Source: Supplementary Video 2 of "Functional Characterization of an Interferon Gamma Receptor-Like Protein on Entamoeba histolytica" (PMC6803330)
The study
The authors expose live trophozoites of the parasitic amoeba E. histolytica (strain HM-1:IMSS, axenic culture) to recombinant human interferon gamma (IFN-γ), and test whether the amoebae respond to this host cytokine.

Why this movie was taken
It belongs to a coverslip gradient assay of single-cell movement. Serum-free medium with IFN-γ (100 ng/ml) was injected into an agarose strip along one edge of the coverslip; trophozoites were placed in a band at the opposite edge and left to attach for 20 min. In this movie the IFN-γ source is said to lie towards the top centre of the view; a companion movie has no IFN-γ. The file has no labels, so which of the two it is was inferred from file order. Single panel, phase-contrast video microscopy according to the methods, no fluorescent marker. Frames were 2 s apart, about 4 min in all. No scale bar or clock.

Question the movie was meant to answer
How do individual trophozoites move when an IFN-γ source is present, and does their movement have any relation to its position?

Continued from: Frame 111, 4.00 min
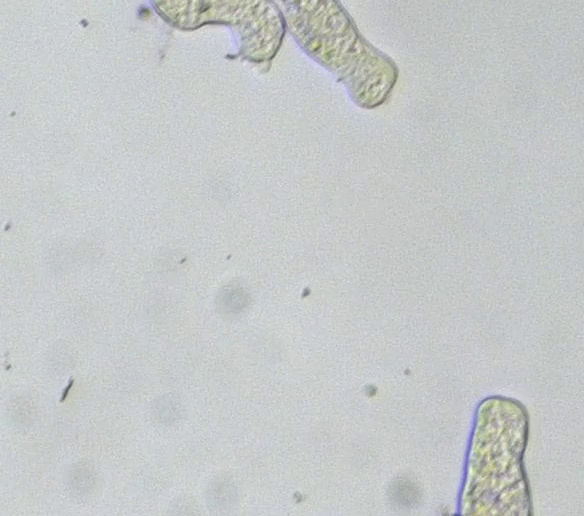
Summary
The trophozoites crawl by pressure-driven protrusion. Clear fluid swells a bleb, granular endoplasm usually fills it within about 4 s, and the rear shrinks into a wrinkled uroid. Actomyosin contraction probably supplies the pressure, as inferred for this amoeba on uncoated glass (PMC11302856), but this movie does not label it. Steering comes from choosing a new outlet. Repeated blebbing at one end kept the second cell on course (0.91 min), while flank and corner blebs turned the uppermost cell repeatedly. After a small early gain, the uppermost cell moved sideways and away from the presumed IFN-γ source until about 1.5 min. The second and third cells touched at about 1.16 min, slid past each other and parted at 1.82 min. The second then met the uppermost cell at 1.96 min, and the pair advanced toward the source, partly leaving view by 4.00 min. The third cell moved mostly out of view away from the source, but part of it stayed visible. It reversed from about 3.1 min, headed toward the source by 3.53 min and paused near 4.00 min.

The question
Partly. The movie shows clearly how individual cells move, but not whether IFN-γ directs them. The uppermost and second cells ended nearer the presumed source, the second by more than two cell diameters, and all three headed that way at 3.93 min. The authors' own description reports increased movement toward IFN-γ compared with control. Against reading this movie alone as attraction, the uppermost cell first moved away, the third ended displaced mainly sideways, and the pair's shared run arose during contact, so its members are not independent. In the companion movie, presumably without IFN-γ, one of two cells also made a similarly straight run toward the same edge, gaining about one diameter. What differs more is speed: before the pair formed, the uppermost and second cells travelled roughly 1.4 to 1.5 diameters per minute, against 0.6 to 0.9 in the companion movie, if timing and magnification match. That would fit faster movement (chemokinesis) as well as attraction; TNF is reported to do both to this amoeba (PMC5349171). Two or three cells per movie and no visible gradient leave either effect unproven; persistent zigzag walking also occurs without any cue in another amoeba (PMC2920832). Many tracks compared with control would be needed.

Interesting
First, contact may limit where the next front opens. At 2.33 min a bleb opened on a free flank after the neighbour covered the old tip, and at about 1.2 min a small bleb vanished as the junction spread over it. However, the outlet that won there had opened before contact, and the uppermost cell later bulged beside its neighbour. My confidence is low to moderate. Comparing bleb angles after contact with cells, inert beads and no object would test it.

Second, a line or waist sometimes persists at a bleb's base (0.91 to 0.95, 1.53 to 1.60, 2.40 to 2.69 min) and disappears as the neck widens. It could be the old cortex, which in other blebbing cells is degraded while a new one forms (PMC12699424); its breakdown may limit how fast a bleb becomes a front. Confidence is moderate; live actin and membrane markers would test it.

Third, polarity is readily reversed. A bud near the uroid grew into a finger by 1.42 min, a recent front became the trailing end by 3.85 min, and the third cell turned back from about 3.1 min. Local cortical weakness may outweigh any fixed polarity. The reversals are clear, the mechanism uncertain; imaging myosin II and locally inhibiting it would test this.

